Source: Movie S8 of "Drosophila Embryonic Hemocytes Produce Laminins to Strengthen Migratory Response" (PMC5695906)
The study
The authors film hemocytes (migratory embryonic blood cells, most of which become macrophages) in living Drosophila embryos and test what laminins, which are extracellular matrix proteins, do in their migration. Several cell populations in the embryo make laminins, including hemocytes, fat body and some neuronal cells.

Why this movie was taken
Earlier work on laminin location used antibodies in fixed tissue, so the authors imaged a tagged laminin live. Both panels show ventral views of stage 15 embryos carrying a GFP-tagged LanB1 gene (green, laminin subunit) and expressing mCherry-Moesin in hemocytes (red; Moesin labels actin). No laminin mutation is stated. Left panel: hemocytes in random migration, no wound. Right panel: hemocytes in an embryo with an epithelial wound; the paper's wounds are made by laser ablation, and the wound is not marked in the frames seen. Stated interval 60 s, for about 60 min; the printed clock (h:min:s) runs from 0 to 0:58:42. Scale bars 40 µm.

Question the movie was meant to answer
Where is LanB1-GFP found in and around hemocytes over time, during random migration and after wounding?

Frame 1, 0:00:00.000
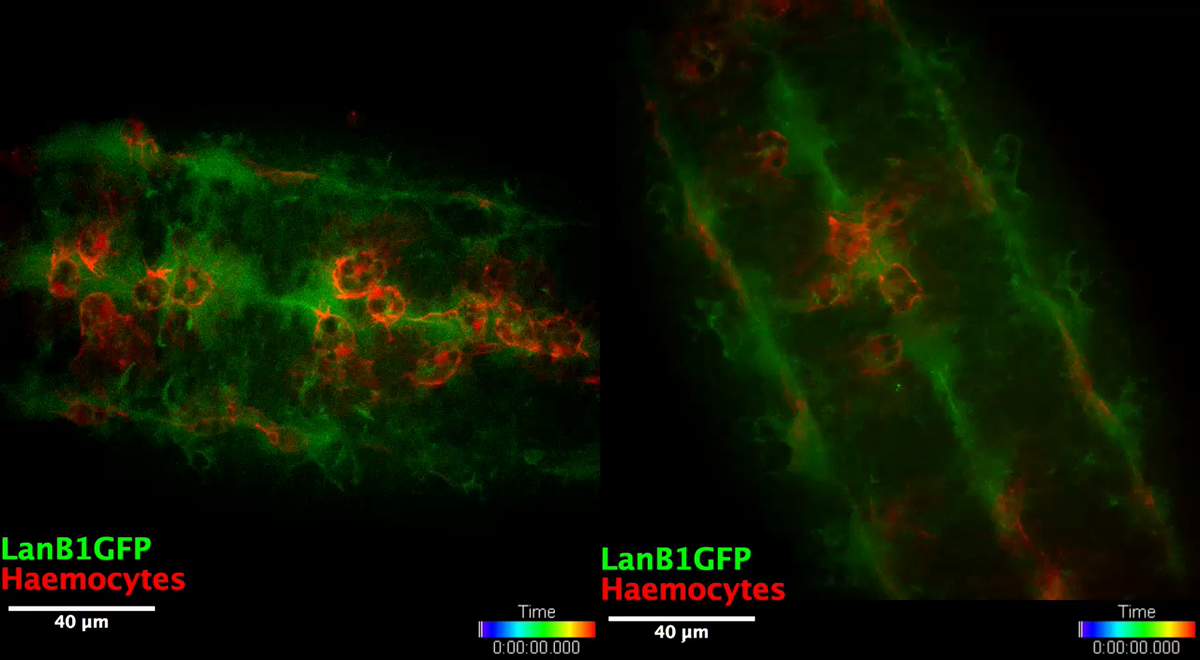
Drosophila hemocytes crawl through a thin fluid space between the ventral epidermis and the nerve cord, extending actin-rich protrusions over basement membrane. Laminin is a building block of that matrix, a secreted trimer of α, β and γ chains. Flies have only one β chain, so LanB1-GFP should report essentially all laminin, whether still inside a producing cell or already deposited. The live tag can show whether hemocytes carry laminin, move along it or change it as they migrate, and whether wounding alters that.

At this stage, hemocytes are known to occupy three ventral lines, one midline and two lateral. Both embryos fit this: mCherry-Moesin cells gather at the midline and lie stretched along the lateral edges. LanB1-GFP follows the same three routes, as diffuse patches and sharper strands, with fine curved outlines beyond the lateral lines that probably belong to matrix around other tissues. Hemocytes therefore already sit in laminin-rich territory, but one frame cannot say who made it. Some cell bodies also contain LanB1 signal, though overlying matrix could contribute. Moesin outlines rounded, dark vacuoles in many cells, probably phagosomes holding engulfed apoptotic corpses.

In the wounded embryo, several hemocytes cluster at the midline, but without a marked wound this cannot yet be called recruitment.

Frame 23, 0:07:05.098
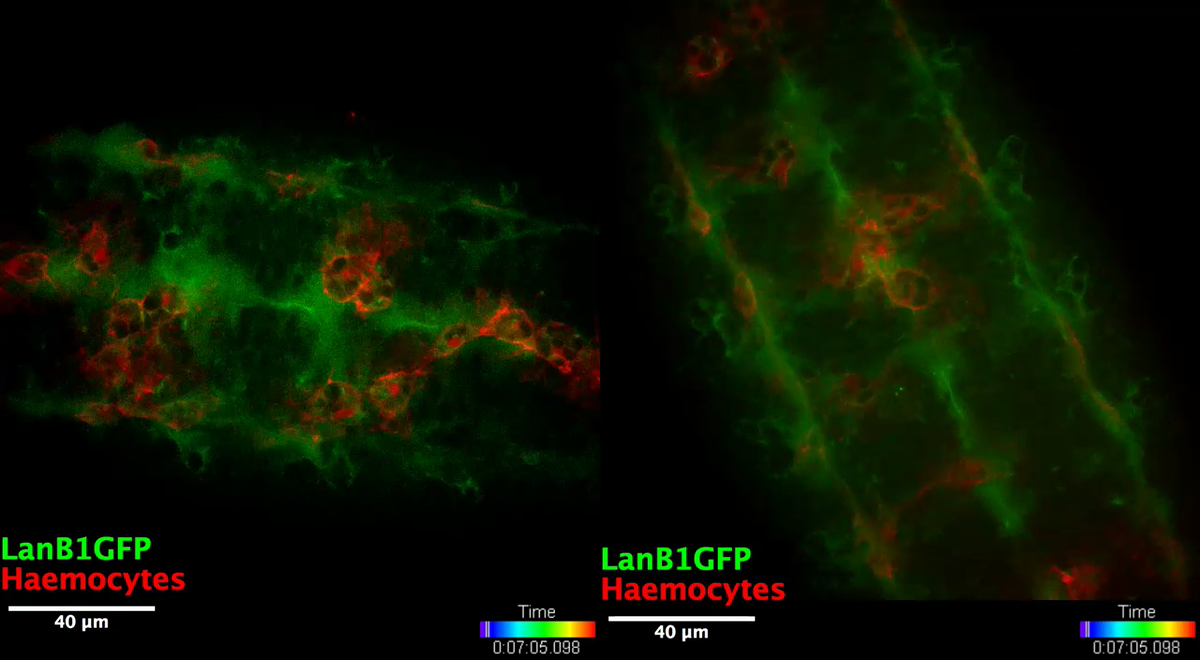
Hemocytes are redistributing over laminin that stays largely in place, so most of the LanB1-GFP behaves like fixed matrix rather than cargo moving with them. In the unwounded embryo, one midline hemocyte crawls about 20 µm toward a lateral line, roughly 3 µm/min, behind a broad, faint mCherry-Moesin lamella. A narrow, Moesin-rich spike still points back to the midline, probably a trailing attachment pulled in as the rear contracts. A second hemocyte travels the same way and settles beside it. The midline laminin strand keeps its position and shape after they leave, and a diffuse branch shows where the first cell had been, perhaps simply uncovered. New deposition cannot be excluded.

A small LanB1-outlined round body with little Moesin also appears near the midline; its identity is unclear.

In the wounded embryo, the midline cluster persists, and a posterior hemocyte stretches between the midline and a lateral line. Neither hemocytes nor laminin clearly converge on a site yet.

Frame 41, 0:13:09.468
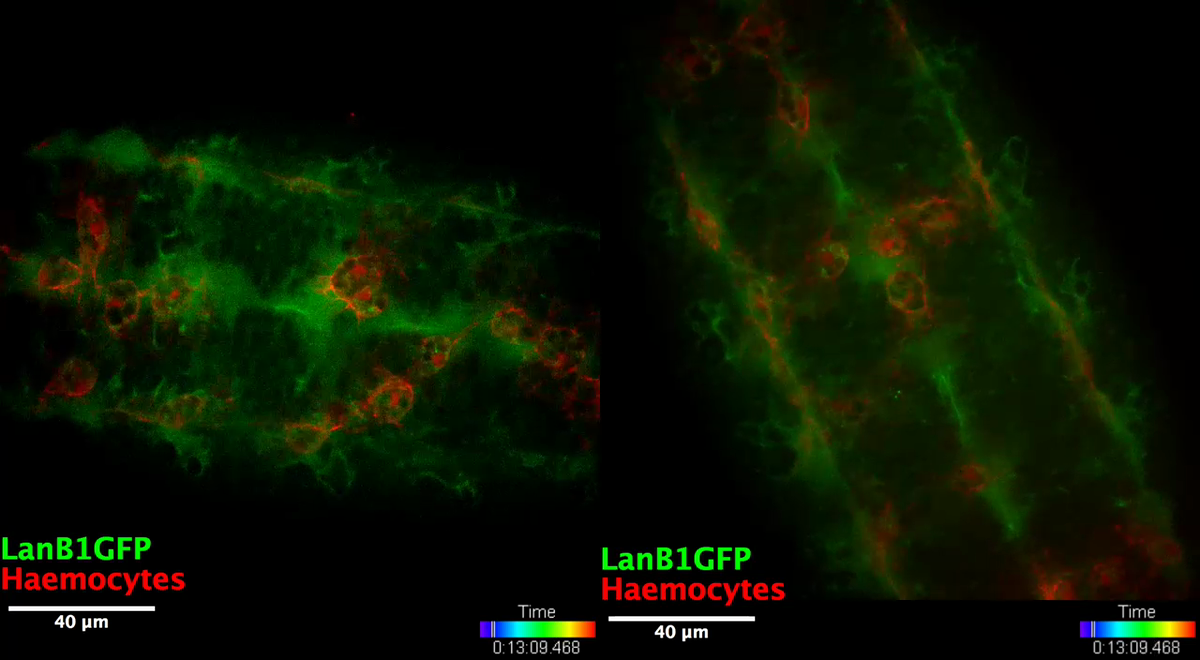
Hemocytes are spacing out in both embryos, while the main LanB1-GFP strands keep their positions. In the unwounded embryo, the crowded group between the midline and one lateral line breaks up: two vacuolated cells stay near the midline, one moves outward, and another lies flattened along the lateral line. Elsewhere, hemocytes that touch are known to repel each other through contact inhibition (PMC4398973), which could explain this, though no single collision is resolved here. The large midline hemocyte loses most of its broad mCherry-Moesin lamella and now puts out short protrusions against the laminin strand, a shift of actin assembly without much travel.

In the other embryo, which shows no sign of a wound yet, the midline cluster loosens into separate cells. One of them leaves toward the near lateral line with a ring of bright LanB1 puncta that travels about 8 µm with its cell body. Those puncta therefore belong to the hemocyte, as secretory cargo or engulfed material, and are not matrix lying over it; a diffuse midline laminin patch stays behind between its former neighbours. The cellular bridge to the lateral line is lost, leaving a compact hemocyte on the midline; another elongates along the midline laminin track.

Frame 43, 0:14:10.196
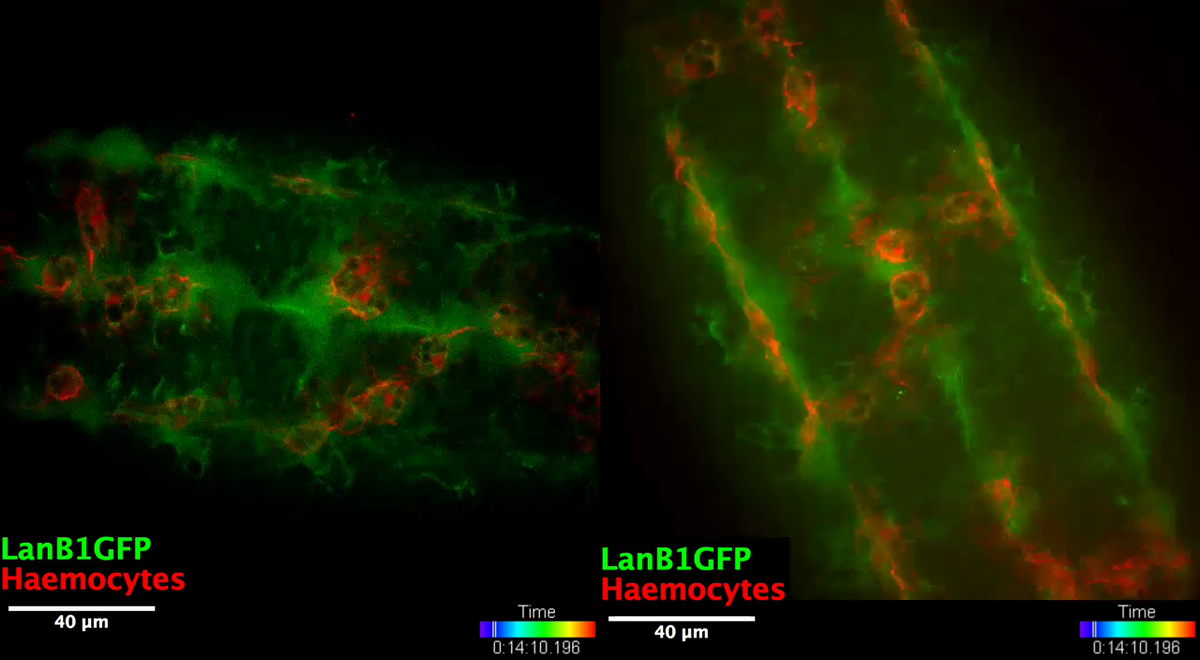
The wound was probably made just before this frame, because one hemocyte has been destroyed or removed. The cell that had crawled from the midline cluster with its LanB1 puncta is gone within one clock minute; only faint Moesin fragments and a few LanB1 specks lie near its last position. The specks could be the dead cell's own laminin cargo, though a match is not proven, and they mark a likely ablation site between the midline and the near lateral line. Both markers and the background also brighten together, and the tissue sits about 2 µm away, as expected if imaging stopped for wounding and restarted with new settings. Brighter lateral lines are therefore not evidence of new laminin or actin, and the real gap may exceed a minute.

The surviving midline hemocytes remain beside the site. A vacuolated one now has a Moesin-rich extension reaching posteriorly and sideways toward a faint cell beside the lateral line; this may be new or only brought into focus. The hemocyte farther posterior lies about 8-10 µm away. No convergence is evident.

In the unwounded embryo, one hemocyte rounds up, retracting its extension, while others elongate along the laterals. The midline laminin strand persists, consistent with stable matrix.

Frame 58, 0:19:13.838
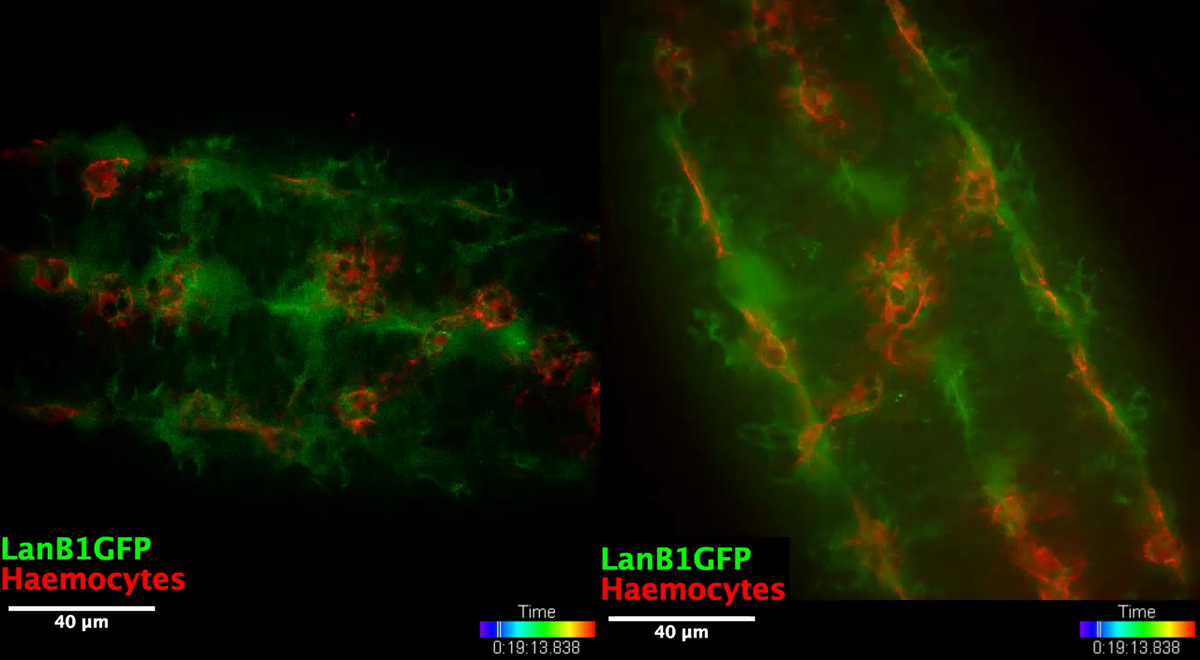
Laminin near the wound is being rearranged before hemocytes surround it. In the wounded embryo, the bright midline LanB1 patch beside the vacuolated pair fades to near its surroundings between 14 and 17 min, and the free end of the anterior midline strand shifts about 4 µm away from the damaged site. A diffuse LanB1 patch on the near lateral line is exposed as hemocytes part there. Tissue recoil after ablation could pull matrix in this way, although refocusing or hemocytes covering the midline patch could contribute. The more distant posterior strand stays put, and the central LanB1 specks persist.

The two vacuolated hemocytes at the midline draw together; the anterior one loses its round outline and becomes a spiky, Moesin-rich cap against its neighbour. Ahead of them, another midline hemocyte spreads a broad lamella. These may be early wound responses, but no general convergence is visible. Farther back, the posterior extension shortens as the faint cell beside it elongates toward the lateral line, opening a gap, perhaps by contact repulsion.

In the unwounded embryo, an elongated cell crosses about 11 µm to a lateral line (about 2 µm/min) and retracts its midline-facing tail. The chain toward the opposite lateral line thins out, and the midline laminin strand persists through this traffic.

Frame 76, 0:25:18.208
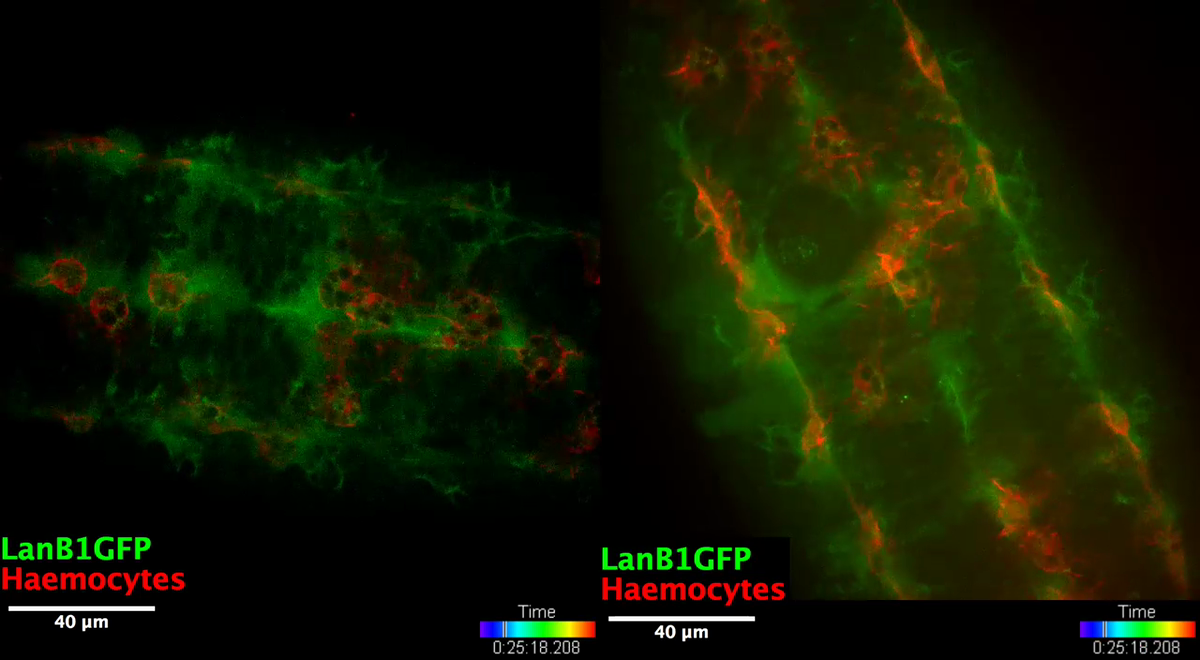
In the wounded embryo, hemocytes now border what is probably the wound: a rounded, LanB1-poor zone about 31 µm wide between the midline and one lateral line, with the LanB1 specks near its centre. Between about 20 and 22 min, a curved band, only faintly traceable at 18-19 min, sharpens along the zone's posterior edge from the lateral patch to the midline pair. It runs close to a faint laminin cross-branch present before wounding, and the free end of the anterior strand shifts another 7 µm or so around the zone. Existing matrix stretched or pushed aside, or brought into focus, explains this better than new secretion.

The pair's anterior cell concentrates Moesin at this border, a midline hemocyte ahead of the zone crawls about 10 µm toward it (nearly 2 µm/min), and a cell leaves the opposite lateral line to form a protrusive chain with the pair, as expected if wound signals attract them. No hemocyte clearly enters the zone, and the bridging cell farther posterior simply detaches from the lateral line and rounds up nearer the midline.

In the unwounded embryo, one hemocyte flattens along a lateral line and others round up at the midline, while its laminin strand persists.

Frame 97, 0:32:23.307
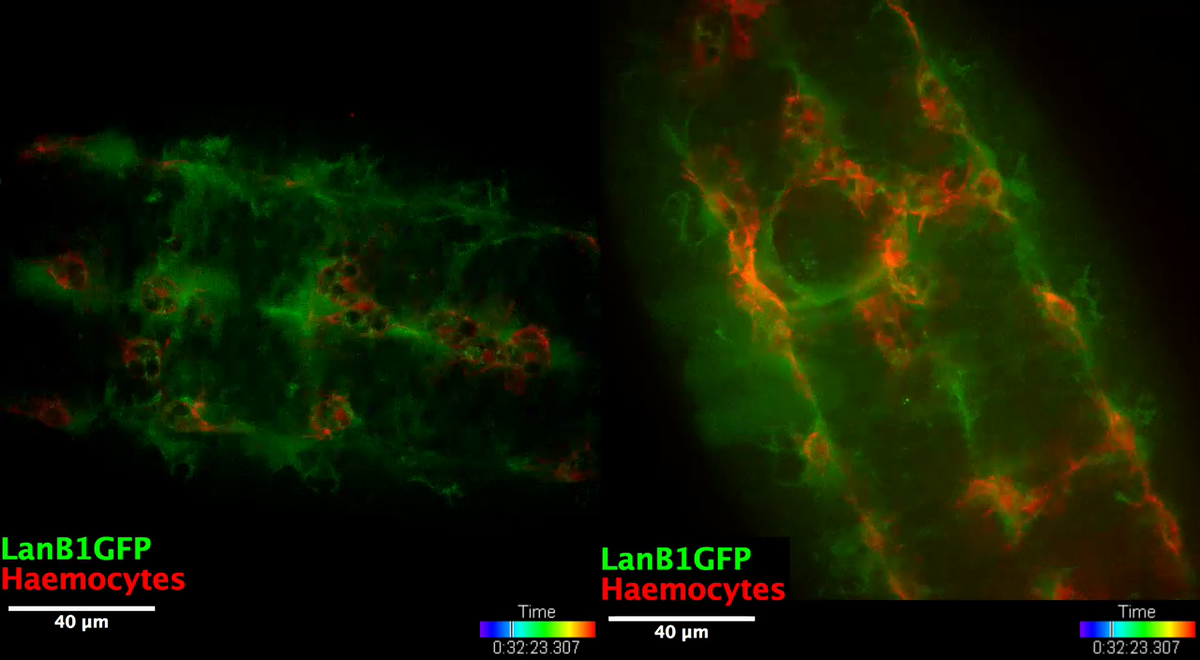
Hemocytes are now being recruited to the wounded site, with Moesin-rich cells enclosing most of the LanB1-poor zone, which strengthens its reading as the wound. They approach from several sides: midline cells ahead of it move in and spread spiky protrusions along its anterior edge, another behind closes about 13 µm (roughly 2 µm/min), and cells on the near lateral line pack against it. This multidirectional approach at ordinary crawling speed suggests guidance by a wound signal; in other fly embryo wounds, hydrogen peroxide attracts hemocytes (PMC3629559). They stop at the rim, so a physical barrier or poor adhesion inside is possible. Not every cell responds: a distant posterior hemocyte instead bridges to the opposite lateral line.

The LanB1 patch tightens into a thin rim, partly visible before hemocytes cover it, and the zone keeps its width of about 30 µm. This favors displaced matrix over hemocyte deposition, although LanB1 overlapping the arriving cells leaves secretion possible.

In the unwounded embryo, one midline hemocyte shifts about 16 µm laterally without comparable convergence, and the midline laminin strand persists.

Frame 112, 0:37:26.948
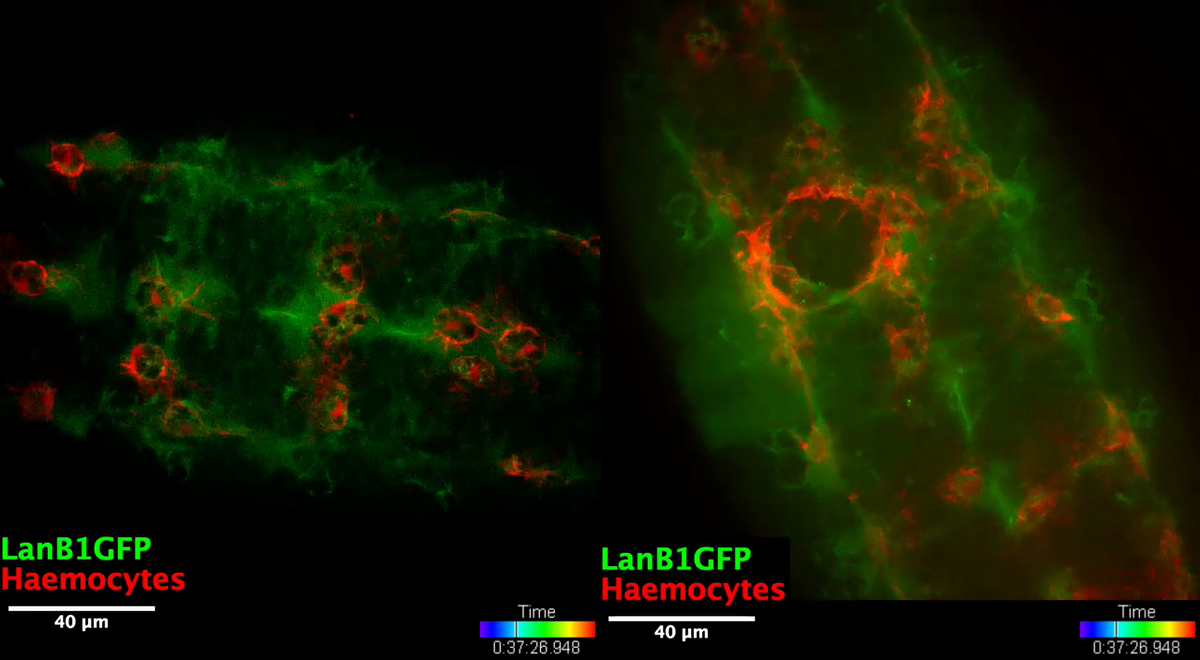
The recruited hemocytes now spread around the wound rim, changing from a cluster at several points into a nearly continuous Moesin-rich ring. Cells at its anterior and midline edges send short spikes inward, then flatten along the border. The posterior gap fills last, mostly in the final minute. Hemocytes therefore probe the zone but still do not occupy it, and it stays about 30 µm wide, consistent with a physical or adhesive limit. The chain from the opposite lateral line breaks up, with some cells staying there.

As Moesin covers the posterior edge, the LanB1 band becomes less distinct. This gives no sign of hemocytes adding laminin there, though covering, remodeling or a focus change could each explain the loss. The LanB1 specks drift about 6 µm to this edge without a visible hemocyte carrying them; debris moving within the wound is a guess.

Farther posterior, the bridging hemocyte group separates, baring a branched laminin patch between two cells.

In the unwounded embryo, hemocytes line up between midline and lateral line without forming a ring, and the midline laminin strand persists. Their Moesin signal nearly doubles in the last minute with no change in LanB1, so a raised mCherry setting, not actin assembly, explains the sharper outlines.

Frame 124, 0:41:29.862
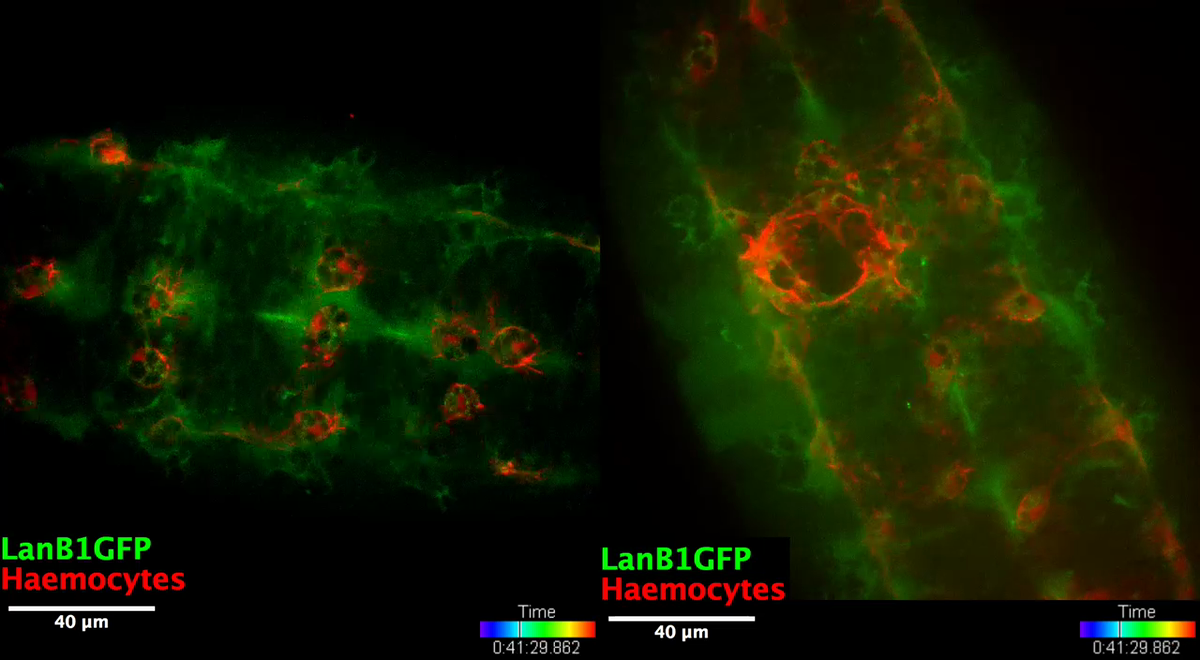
Hemocytes now push from the wound rim into the interior, narrowing its open centre from about 30 to 20 µm. This weakens my idea of a fixed barrier at the rim. From the anterior edge, Moesin-rich spikes lengthen inward and then give way to curved, rounded outlines. Similar dark, Moesin-bounded compartments enlarge at the near-lateral edge. These could be spreading cells with large vacuoles, or phagocytic cups taking up debris. The LanB1-poor zone itself barely narrows, so invasion explains the smaller opening better than epithelial closure, though closure cannot be excluded.

The interior LanB1 specks become hard to find as these compartments cover them; engulfment is possible. LanB1 puncta become more common among the cells of the ring, while a brighter LanB1 spot sits just outside its midline side. The posterior midline hemocyte separates from the ring and moves about 10 µm toward a laminin strand, so attraction is not absolute.

In the unwounded embryo, a hemocyte leaves the posterior midline cluster and carries a group of bright LanB1 puncta about 9 µm toward a lateral line, while the midline laminin strand stays in place. These puncta are therefore inside or attached to the cell, as secretory cargo or engulfed laminin. Another hemocyte crawls about 12 µm along a lateral line.

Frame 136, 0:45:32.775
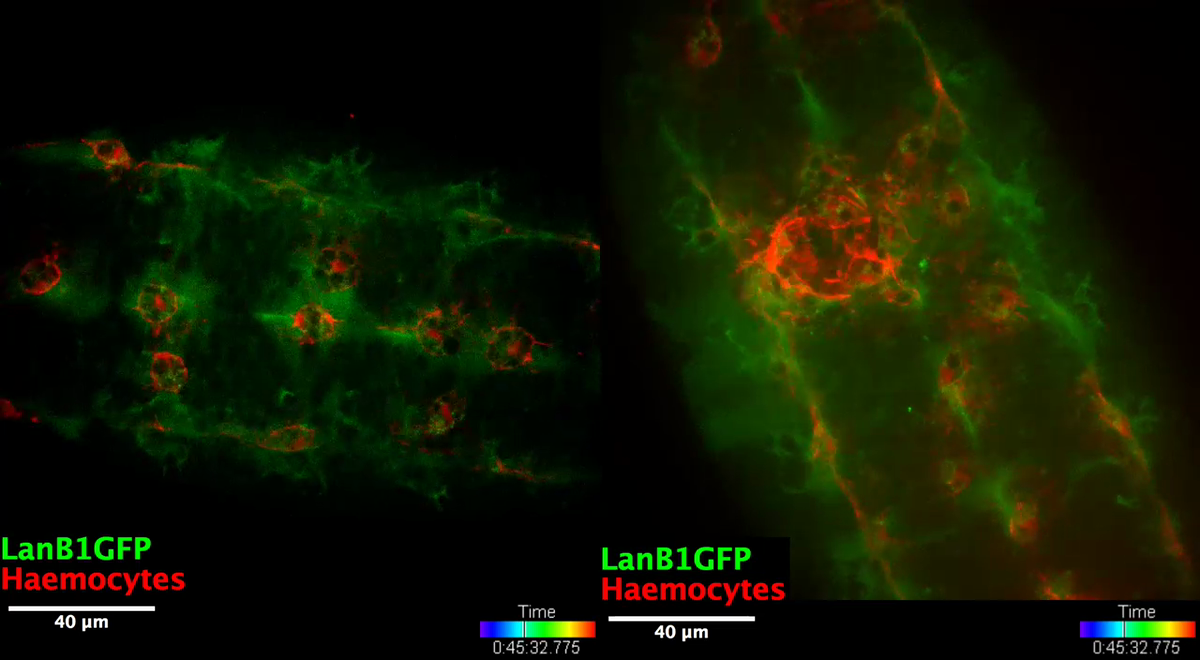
In the wounded embryo, hemocytes continue to fill the wound, mainly by thrusting actin-rich protrusions in from the midline and anterior edges. Isolated Moesin flecks appear in the interior around 43 min, then thick branching bars reach in from the midline rim, leaving a dark centre roughly 10–13 µm across. The flecks may be protrusion tips or phagocytic cups in another plane. The rounded near-lateral compartment shrinks and is lost, so it was probably a gap between lamellae or a transient cup, not a lasting vacuole. The near-lateral rim also draws in about 6 µm, and the LanB1-poor zone narrows to about 27 µm, so the border itself now moves inward; hemocyte crowding or wound contraction could pull it.

LanB1 does not build up inside as actin does, and the bright midline-side spot stays put, giving no sign of new laminin deposition. Farther posterior, a midline hemocyte stretches Moesin along its laminin strand.

In the unwounded embryo, the hemocyte with LanB1 puncta crawls another 6 µm or so and keeps them, so its cargo is neither shed nor left behind as a visible trail. Another settles onto the persistent midline strand and becomes compact, while a third slides about 8 µm along a lateral line.

